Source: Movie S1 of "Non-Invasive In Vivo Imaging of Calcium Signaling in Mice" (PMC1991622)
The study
The authors made transgenic mice expressing GFP-aequorin in the mitochondrial matrix. With its injected substrate, coelenterazine, this reporter emits green light on binding calcium. They test whether whole-body bioluminescence imaging can follow mitochondrial calcium in live mice.

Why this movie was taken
It is part of testing the method on hindlimb muscle. An adult mouse expressing the reporter ubiquitously was given coelenterazine by tail vein and kept under isoflurane. Hindlimb fur was shaved and a platinum bipolar electrode attached to the isolated sciatic nerve, which was given one type of tetanic train (5 ms pulses, 50 Hz, 2.5 s). The single panel shows a greyscale video of the animal with bioluminescence overlaid in pseudocolour (0.07-0.7 photons/pixel/s; 0.3 mm per overlay pixel). The greyscale video came from a separate experiment with the same protocol, so movement and light were not recorded together. Each bioluminescence image integrates 1 s; playback is 6 frames/s. No clock or scale bar is printed, and the stimulus time is not marked.

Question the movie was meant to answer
Does light emission from the reporter change when the sciatic nerve is stimulated, and if so where and with what time course?

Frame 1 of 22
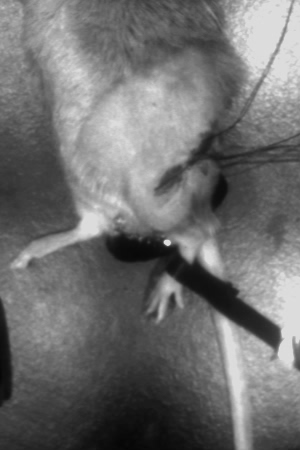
The sciatic nerve of this anaesthetised mouse has been exposed through an opening in the shaved thigh, where the electrode leads enter, and the limb beyond it is at rest. The nerve carries motor axons to the hamstrings and to nearly all muscles below the knee. Normally each motor spike releases acetylcholine at the endplates, the muscle fibre fires, and the sarcoplasmic reticulum releases calcium that lets myosin pull on actin. At 50 Hz these releases overlap into a tetanus. Mitochondria lying close to the release sites take up part of this calcium through their uniporter, which in isolated muscle is known to stimulate the dehydrogenases that feed ATP production. GFP-aequorin in the matrix reports that uptake as light, steeply dependent on calcium, and each reporter molecule is consumed as it emits.

At this moment no part of the body emits above the display threshold, so matrix calcium is probably low throughout, as expected of quiescent muscle; weak emission, or light absorbed by overlying tissue, would be missed. The foot hangs with its toes loosely spread and shows no obvious contraction, but posture comes from a separate run and cannot be matched to the light second by second. The experiment asks whether driving the nerve raises matrix calcium in the muscles it supplies, and how quickly that clears.

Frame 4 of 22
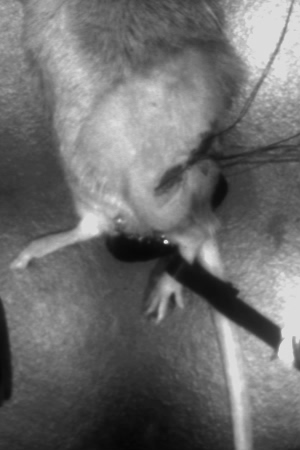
The muscles supplied by the sciatic nerve still show no detectable mitochondrial calcium rise. Over these four one-second integrations, neither the thigh nor the leg emits above threshold, and the hindfoot keeps its relaxed, spread-toed posture in the separately recorded video. The nerve has probably not been driven yet, although the stimulus is unmarked and a weak response could be missed.

A few isolated pixels just reach threshold in one integration and are gone in the next. They are scattered over the trunk and beyond the animal rather than grouped in a muscle, so they fit photon or detector noise better than local calcium uptake.

This dark baseline suggests that the exposed nerve and electrode do not by themselves cause detectable muscle activation. At resting calcium, aequorin is known to be consumed very slowly, so most of the charged reporter should remain available for a later calcium rise.

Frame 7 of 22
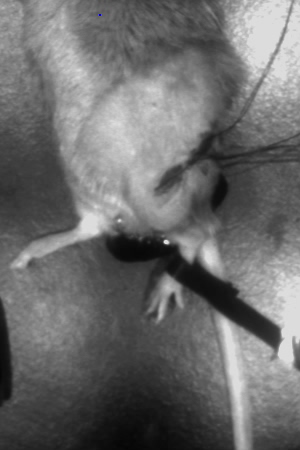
The sciatic-innervated muscles remain at rest, with no detectable rise in matrix calcium over these further three integrations. Neither the thigh around the exposed nerve nor the leg below it reaches threshold, and in the separately recorded video the toes and ankle hold the same relaxed posture. The only emission is a single pixel over the furred trunk, present in one integration and far from any muscle this nerve supplies, so it is probably noise.

About seven seconds of darkness make the baseline more useful. Spontaneous motor unit firing or twitching from nerve injury strong enough to load many mitochondria would probably have shown as repeated light in the same muscle, and none appears. Isoflurane probably helps by suppressing spinal motor output, leaving the electrode as the main likely source of motor spikes. A localised signal in the leg or hamstrings would therefore stand out clearly from this background.

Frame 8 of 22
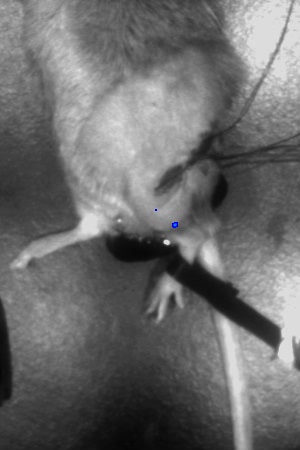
The muscles supplied by the sciatic nerve may be starting to respond. For the first time, grouped emission appears on the stimulated limb, distal to the exposed nerve, in a patch about 1 mm across that is strongest at its centre; a single pixel also reaches threshold nearby. It lies over the lower hamstrings or the upper calf, which the folded posture makes hard to tell apart, and both are sciatic territory.

If this is real, some fibres have probably begun firing and their mitochondria are taking up calcium released from the sarcoplasmic reticulum. A train starting late in this one-second integration would give such a weak, partial signal, because only the first releases would be counted. One integration cannot exclude a chance photon or detector event, so persistence or spread through the same muscles is the test. The foot stays relaxed, but that separate recording cannot decide the matter.

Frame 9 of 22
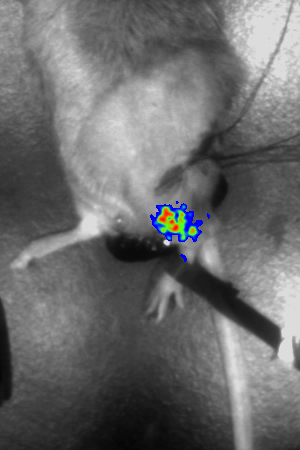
The muscles supplied by the sciatic nerve have switched on, and their mitochondria are now loading with calcium. Within one integration, the faint emission distal to the exposed nerve has grown into a patch roughly 8 by 5 mm that engulfs its earlier site and just reaches the top of the display range. This supports reading frame 8 as the onset. A separate fleck about 1 mm long lies further down the leg; it is larger than the baseline noise, so it may be light from distal muscle or scatter from the main source. The opposite limb and trunk stay dark, as expected if motor axons, not a systemic change, drive the rise.

Repeated sarcoplasmic reticulum release during the tetanus probably holds calcium high beside the mitochondria, so the uniporter loads the matrix within about a second. Aequorin's steep calcium dependence exaggerates the jump. The bright foci cannot be assigned to fibres or single muscles: photon counts are low and tissue scatters light. In the separate video, a faint second image of a moved leg, foot and tail lies over the resting one. The limb was therefore still at rest for most of that exposure and was pulled into a new posture only near its end, so contraction in that run was just starting.

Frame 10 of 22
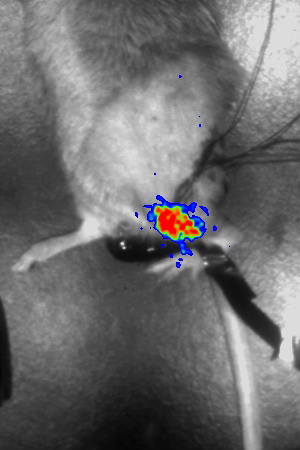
The mitochondria of the driven muscles are still gaining calcium: in this second full integration the displayed light has about doubled, and much of the core now reaches the top of the range, so the true peak may be hidden. The lit area grows by about half around the same centre. Brighter light scattered to the patch edge would itself cross threshold, so deeper loading of already active muscle explains most of this without proving new recruitment. Because emission consumes aequorin, brightening means matrix calcium has probably kept rising faster than the reporter is used up. If frame 8 caught the onset, the 2.5 s train is probably still running or just ending.

In the separate recording the hindfoot is pulled up toward the body, the heel swings outward and the toes draw together, so sciatic-driven muscles clearly generate force across the limb's joints. Light now also extends from the patch toward the ankle and foot, where frame 9 had a single fleck. Its repetition and size make noise unlikely, but it could come from distal leg muscle or be scatter, and it cannot be assigned to foot muscles because light and posture come from different runs. A few isolated specks over the shaved flank are no more numerous than in frame 3 and fit noise. The opposite limb stays dark.

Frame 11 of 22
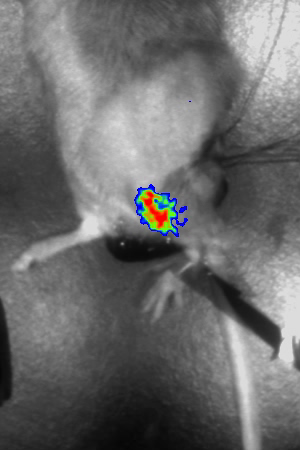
The driven muscles still hold high matrix calcium, but total emission has probably just turned down: displayed light is nearly a fifth lower, the core at the top of the range is smaller, and the faint extension toward the ankle is gone. If frame 8 caught the onset, the 2.5 s train ends about now, so sarcoplasmic reticulum pumps would be lowering cytosolic calcium and the mitochondria starting to export theirs. Aequorin consumption could also dim the light, and saturation hides how large the fall is.

The separate recording catches the limb relaxing. Two postures are superimposed in this exposure, the pulled-up foot of frame 10 and the hanging, spread-toed foot of rest, in roughly equal shares. The force therefore let go partway through, with no sign of a third posture such as ankle extension.

The emitting region has also moved about 3.5 mm toward the trunk. When the limb contracted in the separate recording, nearby thigh skin slid tailward and the incision edge swung toward the back, by about 1.5 to 4 mm; recoil on relaxation would carry a source in roughly the direction now seen. Relaxation in the light run is thus the likeliest cause, although different muscles dominating, or changed overlap with tissue, could look similar.

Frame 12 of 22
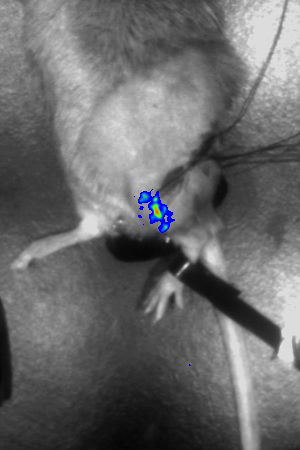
The driven muscles are now rapidly clearing mitochondrial calcium: within one integration the lit area has halved into a broken patch and displayed light has fallen about fivefold, with only a tiny core still near the top of the range. If frame 8 caught the onset, this is probably the first integration wholly after the train. With motor drive gone, sarcoplasmic reticulum pumps would lower cytosolic calcium, uniporter uptake would slow, and matrix efflux, in muscle known to run partly through sodium-calcium exchange, would win. Because aequorin light rises with about the 2.5 power of calcium (PMC6862566), a fivefold dimming needs only about a twofold fall in matrix calcium. Reporter consumption may contribute, but the timing favours clearance.

The remnant is centred where frame 11's patch was, so the last light comes from the same region and the trunkward shift has held; its fragments are too dim to assign to separate muscles. In the separate recording the foot hangs still with spread toes and no trace of the pulled-up posture remains, so relaxation there is complete. The steady position of the light fits a source that moved with the relaxing limb and then stopped.

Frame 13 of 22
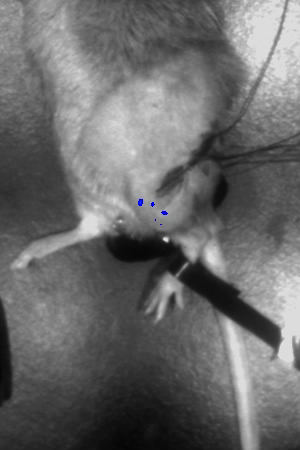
The driven muscles have brought matrix calcium down almost to the limit of this display: within one more integration the patch has faded to a few specks just above threshold. These lie together within the area that was emitting, unlike the scattered baseline noise, so they are probably the tail of the response. The former core has fallen below threshold, a drop of at least severalfold and perhaps tenfold. Because aequorin light is known to rise with about the second to third power of calcium, this needs only about a two- to threefold fall in matrix calcium. Efflux is probably now outpacing uptake, but darkness will not prove a return to resting calcium.

The old core is dark while weaker sites still flicker, which could mean more reporter was consumed there, but so few photons cannot show it. Only a second train could separate consumption from clearance. In the separate recording the foot stays relaxed, with no sign of renewed contraction.

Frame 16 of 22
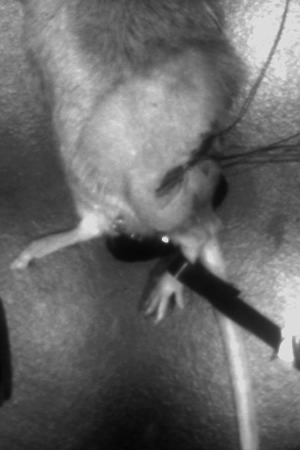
The driven muscles have cleared mitochondrial calcium below what this display can show. Two specks remained in the formerly active region one integration after frame 13, then the limb went dark for two integrations, as at baseline. The specks fell at slightly different sites from those before, so they are better read as chance photons from a dim, shared glow than as persistent calcium hot spots; this weakens frame 13's hint of local reporter depletion. A lone pixel on the tail fits noise.

If frame 8 was the onset, detectable light lasted about seven seconds and outlasted the 2.5 s train by roughly three to four. Nearly all the displayed light had gone by frame 12, however: the specks of frames 13 and 14 amount to about one percent of the peak or less. The tail could reflect slow matrix efflux; in zebrafish muscle, mitochondrial calcium falls more slowly than cytosolic calcium (PMC6862566). Reported matrix decay in mouse muscle ranges from about 100 ms after a twitch (PMC8624975) to tens of seconds (PMC6862566), so this record is compatible with slow efflux but cannot measure it. Any dehydrogenase stimulation could also outlast contraction, helping restore ATP. In the separate recording the foot stays relaxed.

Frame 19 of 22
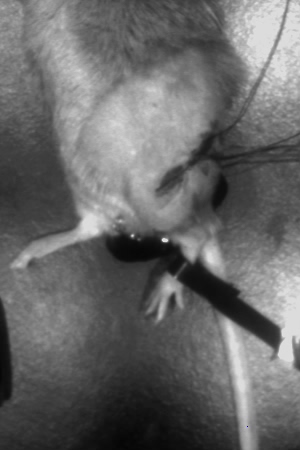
The sciatic-driven muscles stay quiet, with no second rise in matrix calcium over these three integrations. The formerly active region distal to the exposed nerve remains dark, and the foot in the separate recording stays relaxed. The motor axons therefore probably stopped firing with the train, without an afterdischarge large enough to reload many mitochondria. A small residual calcium elevation could still lie below threshold.

One pixel lights for a single integration on the shaved skin just trunkward of the incision, outside the responding patch, so it fits noise. Single pixels also appear on the lower tail in two of the three integrations, close together but not at the same spot. The sciatic nerve does not supply the tail, so this is not part of the response. Frame 16's noise reading still holds, though the repeat leaves room for a faint local glow, perhaps from coelenterazine retained after the tail-vein injection.

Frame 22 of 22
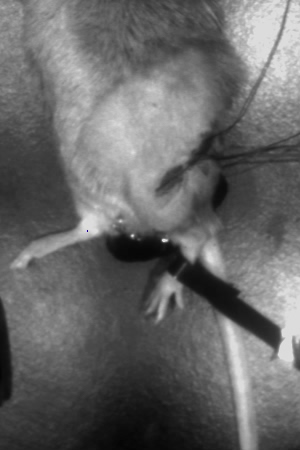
The sciatic-driven muscles remain quiet to the end of the movie, with no detectable return of matrix calcium in the region that responded and a relaxed foot in the separate recording. After one train, the mitochondria therefore show a single transient that rises over about two seconds and fades over about four, with no late wave. With no second train, recovery of the reporter and of the muscle's ability to respond stays untested.

A single pixel now lights on the opposite limb near the trunk, at the same spot in all three frames. Independent photon noise would rarely repeat so exactly, so one light image was probably held over the last frames, or a detector pixel stayed high. If it was held, the true dark period is up to two seconds shorter. A crossed reflex is unlikely: active muscle would give a broader, changing patch. The tail pixels are gone, which weakens frame 19's idea of a local glow there.

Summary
Sciatic motor axons drive the hamstrings and nearly all muscles below the knee. Each spike makes muscle fibres release calcium from the sarcoplasmic reticulum; nearby mitochondria take some up, and GFP-aequorin in the matrix reports it as light. Taking one frame as 1 s, the muscles stayed below the display threshold for the first 7 s, apart from scattered noise. A small patch appeared distal to the exposed nerve in frame 8 and grew to roughly 8 by 5 mm in frame 9. Displayed light doubled again to its peak in frame 10, where the scale saturated, with faint flecks toward the ankle in frames 9-10. It fell by nearly a fifth in frame 11 and about fivefold more in frame 12, left specks in frames 13-14, and was gone from frame 15 with no second rise. Mitochondria probably loaded during the 2.5 s train, then exported calcium, although aequorin consumption may have sharpened the fall. In the separate video the limb was pulled up late in frame 9, held through frame 10 and released during frame 11, consistent with this protocol driving contraction.

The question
Yes: emission rises strongly but transiently in one region of the stimulated limb, over the lower hamstrings or upper calf. It goes from threshold to peak in about two seconds (frames 8-10), loses most of its brightness in the next two (frames 11-12) and drops below threshold by frame 15. The opposite limb and trunk show no comparable response. The movie answers clearly that light changes and roughly where. It answers the time course only partly: the stimulus is unmarked, so latency and its link to the train are inferred, saturation hides the peak, and 1 s integration blurs the kinetics. The separate video cannot time it either: its pulled-up posture fills only about one and a half frames, less than the 2.5 s train if those frames are also 1 s. With one train and no nerve block or reporter-negative control, the cause and mitochondrial origin rest on the experimental design.

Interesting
First, light may outlast the train by three to four seconds, but the last two seconds hold only about one percent of the peak (frames 13-14). Matrix calcium may clear more slowly than cytosolic calcium, as reported in zebrafish muscle (PMC6862566), but here I am unsure. Mark the stimulus, sample faster, compare with a cytosolic aequorin mouse, and block mitochondrial sodium-calcium exchange.

Second, the main patch is far smaller than sciatic territory, and only faint flecks, possibly scatter, lie toward the ankle and foot. Muscles there may load less calcium, lie deeper, receive less coelenterazine or be hidden, for example by the dark strap-like object across the lower leg if it was also there in the light run. I am unsure. Stimulate the tibial and common peroneal branches separately, image from several sides, and measure total reporter in dissected muscles.

Third, the emission shifts about 3.5 mm trunkward in frame 11 and its last specks stay there. Tissue around the incision moved by 1.5 to 4 mm during contraction in the separate video, so recoil on relaxation is the likeliest cause, but different muscles may have dominated late. Record video and light simultaneously with the limb fixed; a shift that persists would favour different muscles.

